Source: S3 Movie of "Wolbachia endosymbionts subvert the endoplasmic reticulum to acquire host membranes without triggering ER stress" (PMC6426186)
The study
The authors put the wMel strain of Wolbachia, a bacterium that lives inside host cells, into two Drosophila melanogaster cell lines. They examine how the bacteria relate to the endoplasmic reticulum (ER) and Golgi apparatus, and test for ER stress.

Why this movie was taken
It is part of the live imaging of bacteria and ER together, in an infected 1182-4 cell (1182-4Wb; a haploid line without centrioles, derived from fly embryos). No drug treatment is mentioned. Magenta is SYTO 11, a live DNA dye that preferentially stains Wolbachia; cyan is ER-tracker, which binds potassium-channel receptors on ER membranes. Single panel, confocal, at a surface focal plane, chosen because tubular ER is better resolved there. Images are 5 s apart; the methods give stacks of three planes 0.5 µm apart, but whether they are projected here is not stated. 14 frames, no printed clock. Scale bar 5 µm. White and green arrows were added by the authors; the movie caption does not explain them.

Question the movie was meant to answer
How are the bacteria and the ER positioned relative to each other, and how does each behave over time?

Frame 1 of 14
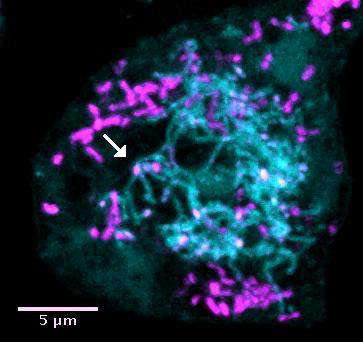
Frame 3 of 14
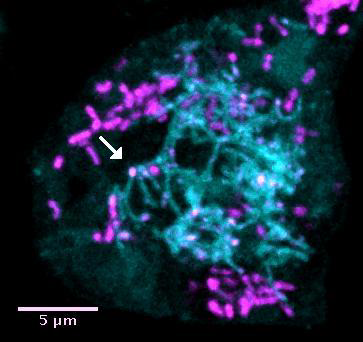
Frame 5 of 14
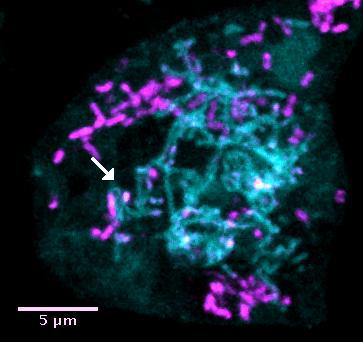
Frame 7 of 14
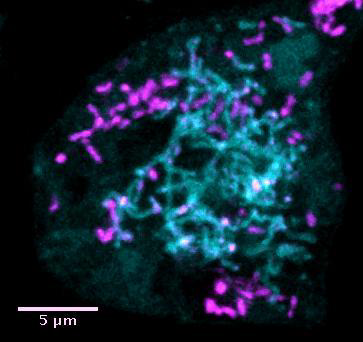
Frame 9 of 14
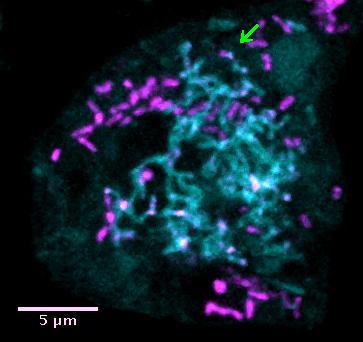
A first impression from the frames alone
One ER-labelled Wolbachia makes a fast directed run while its neighbour on the same ER stays. Frames: two bacteria share an ER corner. Between frames 4 and 5 the one with stronger ER-tracker is displaced about 1.5 µm toward the upright rods, while its partner stays. It is still double-labelled when it arrives. This is much larger than the usual 5 s step of a few tenths of a µm. Established: motors carry Wolbachia in fly oocytes, and ER tubules can grow or slide along microtubules. Inference: the amount of attached ER may decide which bacterium moves, either as a motor-bearing ER wrap or because the tip of a retracting or sliding tubule carries it.

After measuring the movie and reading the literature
An ER-labelled Wolbachia jumps, as the authors show
In one cell, one ER-labelled Wolbachia shifts about 1.5 micrometres within five seconds while its neighbour stays put; the authors already track this bacterium in their figure, and what moves it cannot be told from this movie.

What moved this bacterium cannot be told here. That would need labelled microtubules, faster frames and disrupted motors, and none is available. The paper's two other movies are fixed z-stacks, so repetition could not be tested either. The one rule that could be tested, that ER load decides which bacterium moves, came out unsupported.

The jump itself is real: one event, in one cell. Between frames 4 and 5 the bacterium at the white arrow shifts 1.46 µm, while its neighbour moves 0.14 µm and the image drifts by at most 0.2 pixel. The old site empties and the new one fills together; the new site held no bacterium in frames 1-4. Size, DNA brightness and ER label match before and after. A swap with another bacterium is unlikely, though a 5 s gap cannot exclude it.

The first reading needs trimming. 'Directed run' is too strong: one unresolved step is followed by a partial return and another advance. The neighbour is beside the ER rather than clearly coated, since its ER value is mostly near colour bleed.

The ER changes during the jump. A strand lying on the path in frame 4 is off that line in frame 5, and the bacterium sits at the end of the lower ER loop. Retraction is one reading, but two strands remain about 10 pixels to the side, so the strand may have swung. ER patches also go dark in all 13 intervals, so the coincidence carries little weight. ER carrying the bacterium (about 45%) and a motor pulling it (about 40%) are nearly level.

For ER load, losses beyond 0.8 µm occur in 3 of 87 ER-high and 11 of 533 ER-low body-intervals (p=0.43); stricter and looser cuts give p=0.10 to 0.58. The test is weak and omits a second ER-positive candidate, the green-arrow body, which by eye jumps about 1.7 µm between frames 9 and 10. That body favours the idea slightly, but shows no obvious retracting strand.

The event is already in print. Figure 3A tracks this bacterium with a yellow arrowhead, marks its previous position, and places it within an ER tubule; green arrowheads track the second. The text describes bacteria in dynamic ER tubules, and the discussion invokes kinesin and dynein. Outside the paper, ER-marked Legionella vacuoles move on microtubules and kinesin moves Wolbachia in oocytes. What is left is a distance and a still neighbour: a sound observation of low novelty.

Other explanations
1. Motor transport of the bacterium, with ER following or merely changing at the same time; about 40%. For: at least 0.29 µm/s is compatible with motors (inference); Wolbachia use kinesin in oocytes (PMC6110520); the second candidate jumps without an obvious retracting strand. Against: the back-and-forth in frames 5-7. No motor or microtubule is seen.
2. Two bacteria, one leaving and one entering focus; about 7%. For: 5 s gaps, thin sampling. Against: conserved size and intensities, empty destination in frames 1-4, and exactly one lost/new pair of bright double-labelled bodies at that interval.
3. Drift or drawn arrow; under 1%. The remaining probability (about 8%) is other causes such as cytoplasmic flow.
4. ER load decides which bacterium moves: not supported. Losses beyond 0.8 µm: 3/87 ER-high versus 11/533 ER-low body-intervals (p=0.43); beyond 0.6 µm 5/87 versus 23/533 (p=0.58); SYTO >190, 0.8 µm 1/37 versus 2/318 (p=0.28); SYTO >190, 1.0 µm 1/37 versus 0/318 (p=0.10), that one being this event. The test mixes real moves with focus loss, intervals are not independent, and its brightness cut omits the second ER-positive candidate, so it may undercount ER-high movers. Not excluded.

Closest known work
Nearest: PMC6426186 (source, opened): same bacterium and jump, marked in Fig 3A. Left as new: only the 1.46 µm measurement and the still neighbour.
PMC3777869 (opened, passages): calnexin-GFP (ER marker) Legionella vacuoles move on microtubules at about 40 nm/s, 15 s frames; same kind of event, different bacterium.
PMC6110520 (opened, passages): kinesin-mediated Wolbachia transport in fly oocytes; no ER tracking in the passages read.
PMC10865983 (opened, passages): wMel wrapped by ER in mosquito cells with the same dyes; no movement result in the passages read.
PMC8355327 (opened, passages): ER tubule motion quantified; no bacteria.
PMC8316374, PMC10726010 (search abstracts only): ER contact restricts endolysosome motility; plastid and ER behaviour is coupled.

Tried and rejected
Plain nearest-neighbour ER-versus-step correlation (rho -0.005, n=915) was discarded because it misses the known jump; same-brightness matching recovers it but its brightness cut omits the green-arrow body. Unrestricted linking mislinked this event and was not used. My earlier claim that loss of the strand distinguishes this jump was withdrawn: the strand may have swung, and such losses are common. Drift and arrow cover were rejected; a body swap is unlikely. Fading is strong (mean red 21.9 to 10.0) but cannot move a body.

